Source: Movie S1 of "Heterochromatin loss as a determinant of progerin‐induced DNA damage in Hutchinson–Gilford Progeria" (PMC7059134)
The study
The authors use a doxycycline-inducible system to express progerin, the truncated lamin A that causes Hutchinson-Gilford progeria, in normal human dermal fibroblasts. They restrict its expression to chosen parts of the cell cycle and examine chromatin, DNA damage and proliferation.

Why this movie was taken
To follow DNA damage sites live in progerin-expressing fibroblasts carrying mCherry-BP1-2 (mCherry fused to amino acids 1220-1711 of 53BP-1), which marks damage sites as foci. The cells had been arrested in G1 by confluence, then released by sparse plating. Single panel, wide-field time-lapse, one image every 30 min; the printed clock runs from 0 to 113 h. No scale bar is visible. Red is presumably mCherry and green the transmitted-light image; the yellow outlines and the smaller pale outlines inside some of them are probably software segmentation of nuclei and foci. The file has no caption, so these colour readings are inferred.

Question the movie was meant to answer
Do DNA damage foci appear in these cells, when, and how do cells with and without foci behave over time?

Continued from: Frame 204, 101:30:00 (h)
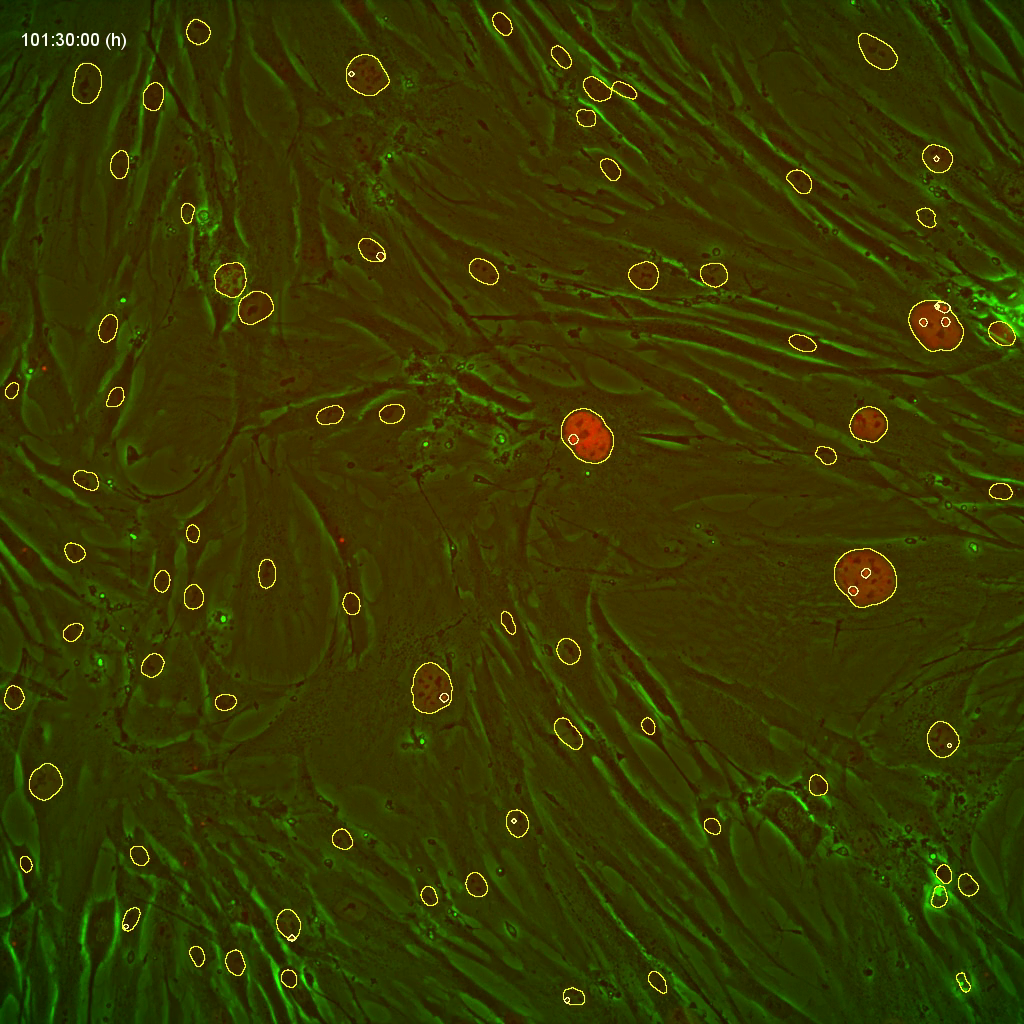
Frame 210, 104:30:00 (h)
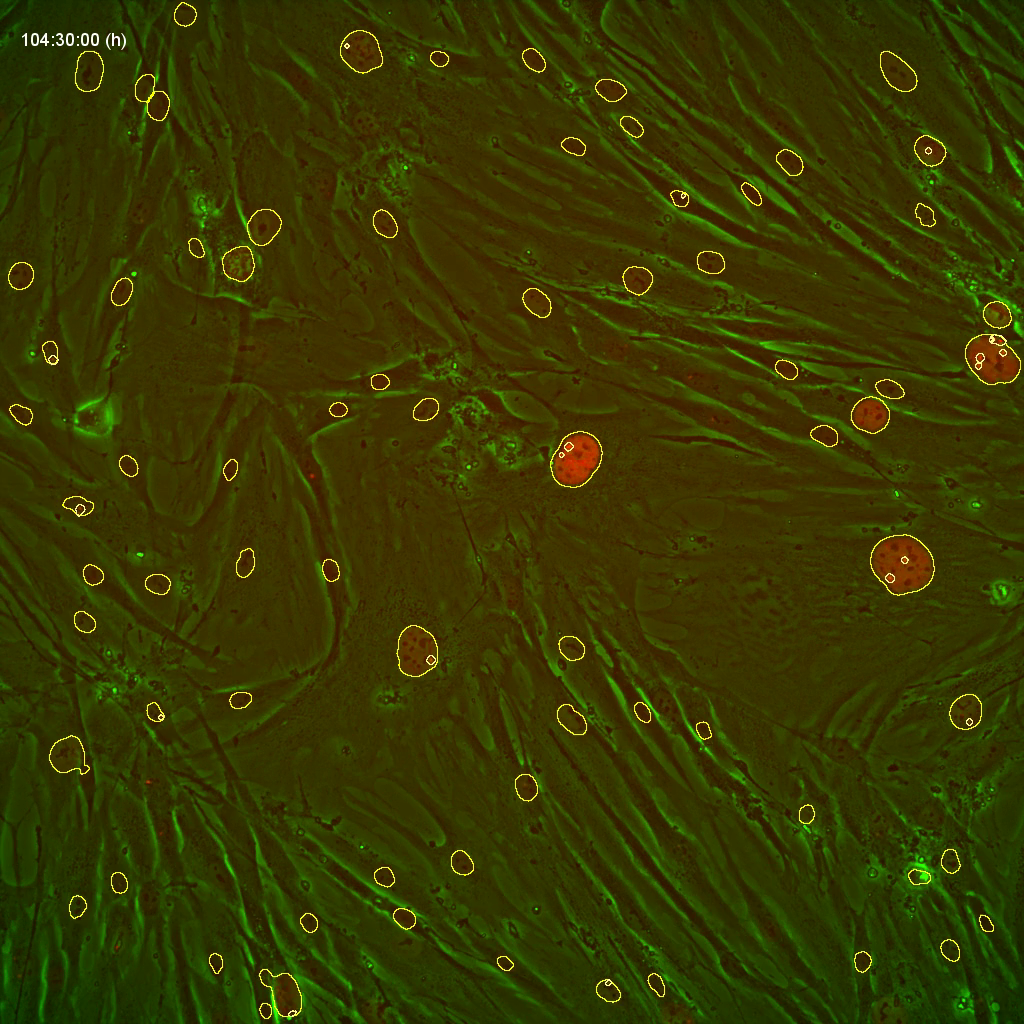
Weak expressers continue to divide rapidly. One unmarked fibroblast is flat at 103 h, a bright sphere at 103.5 h and paired small nuclei at 104 h, with its daughters clearly apart and unmarked by 104.5 h. Another cell rounds up at 103.5 h and becomes an irregular bright body beside small nuclei at 104 h, probably also mitosis. A cell that has retracted and brightened at 104.5 h may be entering it.

The strong mCherry-BP1-2 expressers remain undivided. The strongest one's nucleus rotates within its cell by roughly 75° in 3 h, and its original focus turns with it, as expected if 53BP1 is bound to a fixed chromatin lesion; rotation driven by the cytoskeleton is known in other fibroblasts. Its second mark comes and goes, but each time it returns beside the original at the same place relative to it, turned with the nucleus. It is therefore probably a real, weak focus at one site, crossing the detection limit, rather than noise or a series of new breaks. The broad, striated cell carries two foci in place as its nucleus shifts. The migrating multi-focus cell keeps its pattern, with an extra mark beside one focus from 103.5 h, perhaps a splitting focus or weak recruitment. Some weaker nuclei lose recent marks, whereas two fairly large ones still have one each.

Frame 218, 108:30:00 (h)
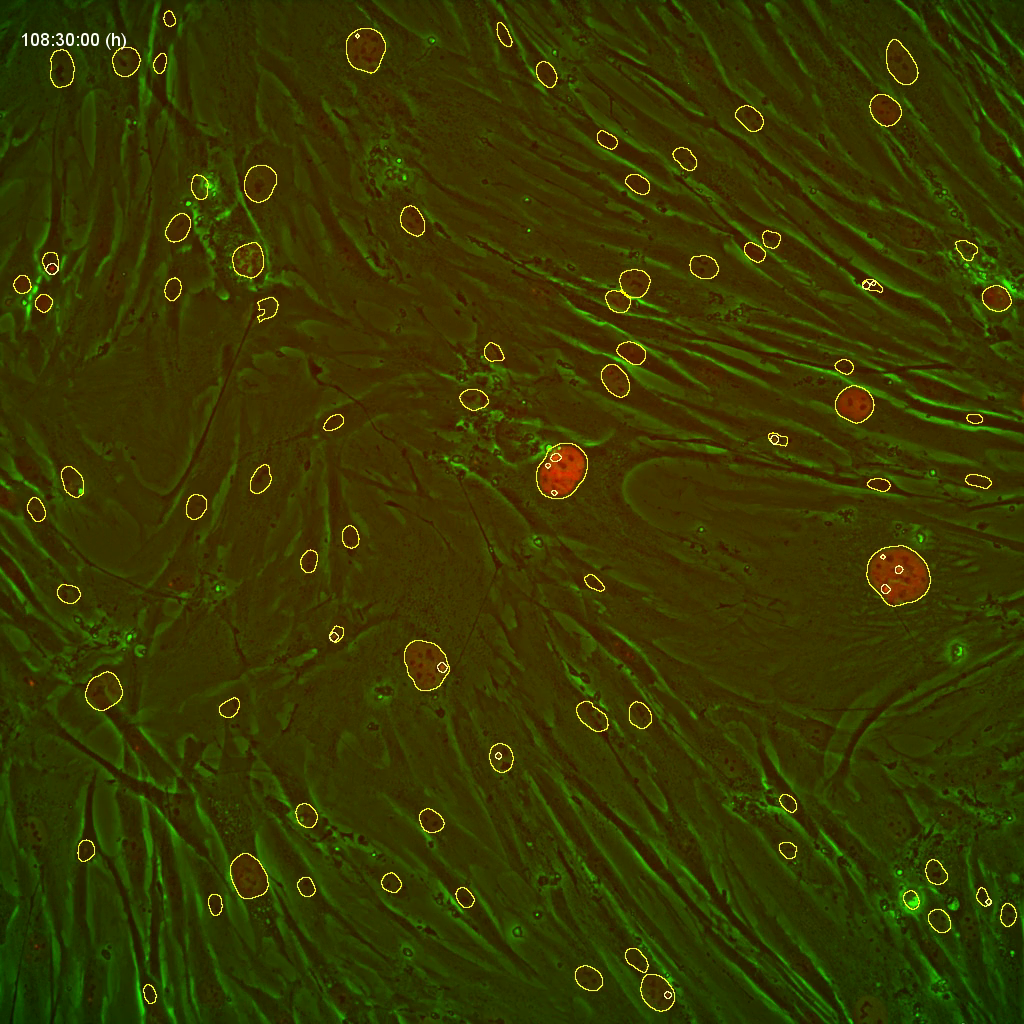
Weak expressers are still cycling. One small, unmarked fibroblast, beside the moderately strong expresser that also lacks foci, is flat at 106.5 h, round at 107 h, and has two separated, unmarked nuclei by 108 h. Others round up at 106 and 108 h and give way to small neighbouring nuclei within half an hour, probably daughters. The cell that had retracted at 104.5 h is no longer bright by 105 h, but its outcome is unclear.

The strong mCherry-BP1-2 expressers with foci do not divide. The broad, striated one keeps both foci in place, and a third mark returns at 105.5, 108 and 108.5 h, each time at the same place relative to the two lasting foci. The strongest expresser regains its opposite-end mark at 108 and 108.5 h, again at its old site once the nucleus's rotation is allowed for. Return to fixed sites suggests weak 53BP1 accumulations that persist near the detection limit, rather than new breaks or random noise. The migrating multi-focus cell reaches the edge by 105 h and leaves undivided.

A weaker, fairly large nucleus keeps its single rim focus, while another loses its mark after 106 h, through repair or missed detection.

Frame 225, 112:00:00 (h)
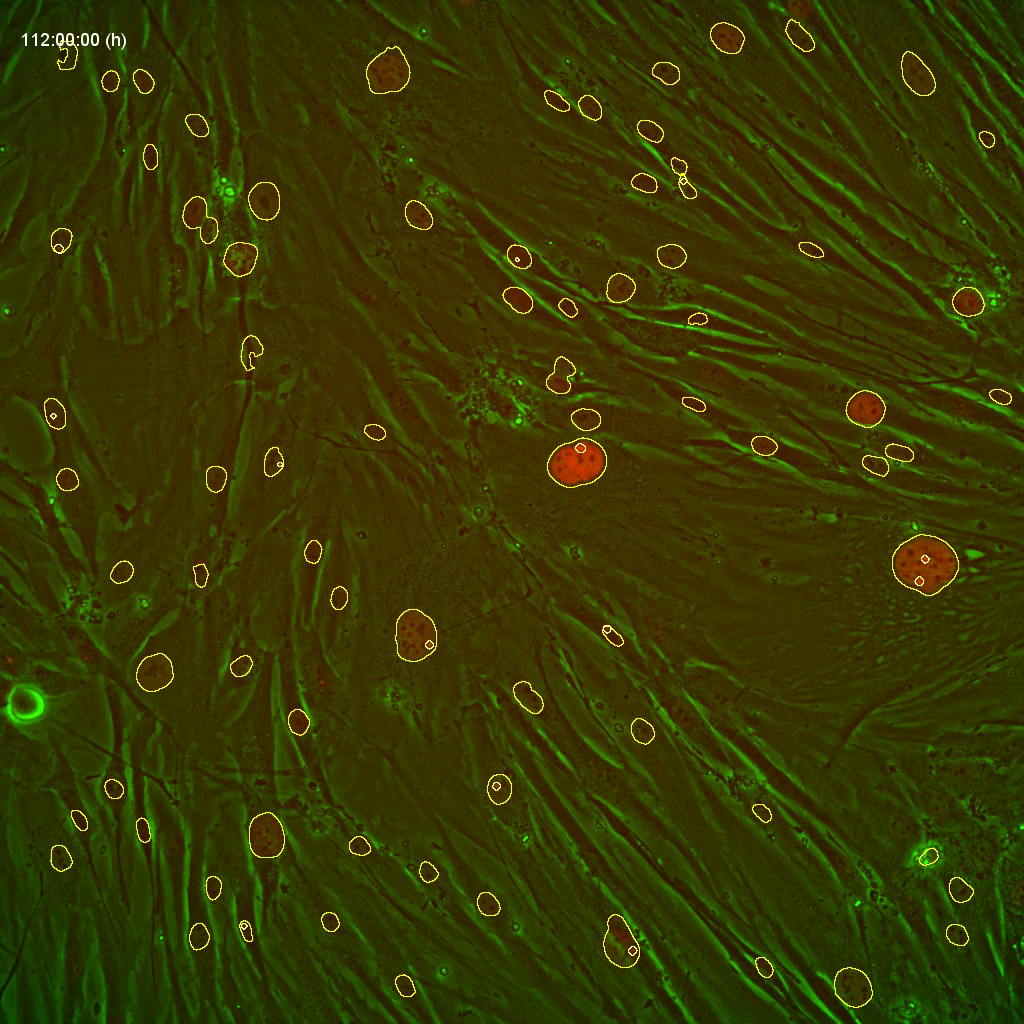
Near the end of the movie, weak expressers still complete mitosis quickly while conspicuously damaged cells persist undivided. An unmarked fibroblast next to the strongest mCherry-BP1-2 expresser is flat at 109 h, retracts at 109.5 h and is a bright doublet at 110 h. Its two daughter nuclei are flat and apart by 111 h. The doublet's marks are absent from those daughters, so they probably reflect the compact, refractile state rather than lasting damage. Another cell rounds up at 111 h and gives way to small neighbouring nuclei, probably daughters. A third is a bright sphere at 112 h, its fate unresolved.

The strongest expresser keeps its original focus; its opposite-end mark is gone by 109 h, and a neighbouring mark flickers. The broad, striated fibroblast still holds two stable foci about 60 h after first marking, with its weak third mark at 109 and 110 h. This fits unrepaired lesions and a durable, possibly senescent arrest. Three weaker nuclei also keep single foci, one of them since 74.5 h, whereas the moderately strong expresser has none, so reporter brightness alone does not explain foci.

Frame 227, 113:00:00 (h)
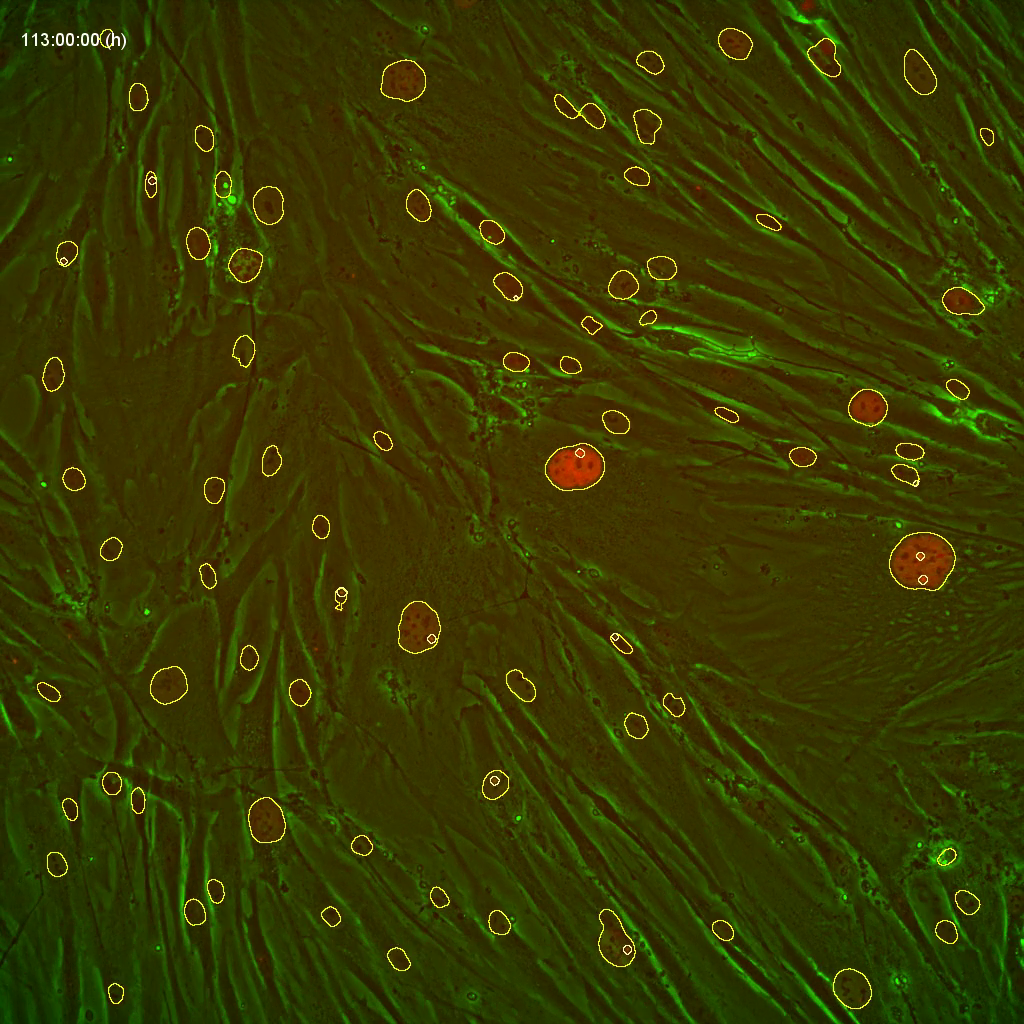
The movie ends with a broad split: weak expressers are still cycling, and conspicuously damaged fibroblasts persist undivided. The sphere seen at 112 h at the field's edge is gone by 112.5 h, and a small, flat nucleus without a mark lies nearby and persists. This probably reflects mitotic exit, although a second daughter is not clearly visible. A spindle-shaped weak expresser brightens and narrows at 113 h, possibly retracting before mitosis, but the recording stops there.

The broad, striated fibroblast keeps two foci about 60 h after first marking, and the strongest mCherry-BP1-2 expresser keeps its original focus. An extra mark in each appears only at 112.5 h, so neither is secure new damage. Several weaker nuclei keep single foci, while the moderately strong expresser still has none.

Foci thus arise in a minority, often last for days and accompany migration, and the cells that hold them longest do not divide while watched. The rule is not absolute, since marked cells divided around 43 and 71 h. Lasting checkpoint arrest is the likely explanation for the persistent cases, but the movie measures neither progerin nor arrest markers, and weak reporter could hide foci in dividing cells.

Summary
Progerin, permanently farnesylated, lodges at the nuclear envelope and in other work promotes DNA damage. The mCherry-BP1-2 fragment binds break-associated chromatin marks and gathers into foci. After release from confluence, the fibroblasts spread and migrated for about 25 h before the first clear mitoses, four of them at 25-29 h. One strong expresser, probably binucleate, already carried marked spots at 0 h. Another gained its first marks at 13 h and about eight by 19.5-22 h, when S phase is plausible, and stayed undivided while in view. At 43-44.5 h a strong expresser with two small marks divided into two marked daughters. A broad, striated fibroblast lost its largest focus by 71 h but kept two from about 52.5 to 113 h without dividing. Meanwhile, weak expressers made nearly all of roughly fifty visible divisions, often going from flat to paired nuclei within about an hour. Outlined nuclei rose from about 15 to the mid-60s by 78 h, partly through immigration, then more slowly to the mid-70s as the field filled.

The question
The movie answers partly. Foci do appear, in a minority of cells: some are present at 0 h, some arise around 13-22 h, and others follow mitosis (44.5-49 h) or are first marked later. Cells with conspicuous, lasting foci migrate but do not divide while in view, best shown by the striated cell at 63.5, 88.5, 101.5 and 113 h. Most dividing cells have no marked focus, for example at 24.5-26.5 and 103-104.5 h. The separation is not absolute: a weaker expresser marked from 67.5 to 70 h divided by 71 h, like the strong mother at 43 h. So foci first seen within a few hours of mitosis are compatible with division, whereas foci lasting tens of hours go with its absence. Persistent damage holding a checkpoint is the likely link; yet in other work progerin raised damage in immortalised cells without altering their cycle (PMC11620420). Cells enter and leave, weak reporter may hide foci, and no progerin signal, cycle marker or progerin-free control is shown, so neither cause nor permanent arrest is established.

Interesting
Sister cells diverge. After the 44.5 h division, one daughter kept foci until it left at about 83 h, while the other lost its marks stepwise by 61 h; yet that sister had still not divided at about 93 h. Inherited under-replicated DNA, or a checkpoint outlasting visible damage, could explain this: elsewhere, S-phase damage in the mother raises p21 in daughters and can arrest them (PMC5364389). Confidence is low, from one pair; tracking many sisters with p21 and PCNA reporters would test it.

Lasting foci often occur in outsized, reporter-rich nuclei. These cells may be polyploid or senescent, and non-dividing cells may simply accumulate undiluted reporter. The association is moderately secure, although bright reporter favours detection, one moderately strong expresser lacked foci, and one weaker nucleus kept a single rim focus from 74.5 to 113 h. DNA content, endogenous 53BP1, γH2AX and senescence staining, with a progerin-off control, would separate these possibilities.

The strongest expresser's nucleus rotates by about 120° between 101.5 and 113 h, and the striated cell's turns by about 85° between 80 and 95 h; foci, including faint intermittent ones, keep their places on the turning chromatin. Cytoskeletal forces probably still reach these nuclei, although progerin impairs nesprin-2-SUN2 LINC function and fibroblast polarity in other work (PMC13282567). Confidence is good for rotation, low for any progerin effect; faster imaging with and without progerin, plus LINC-complex or microtubule disruption, would test this.

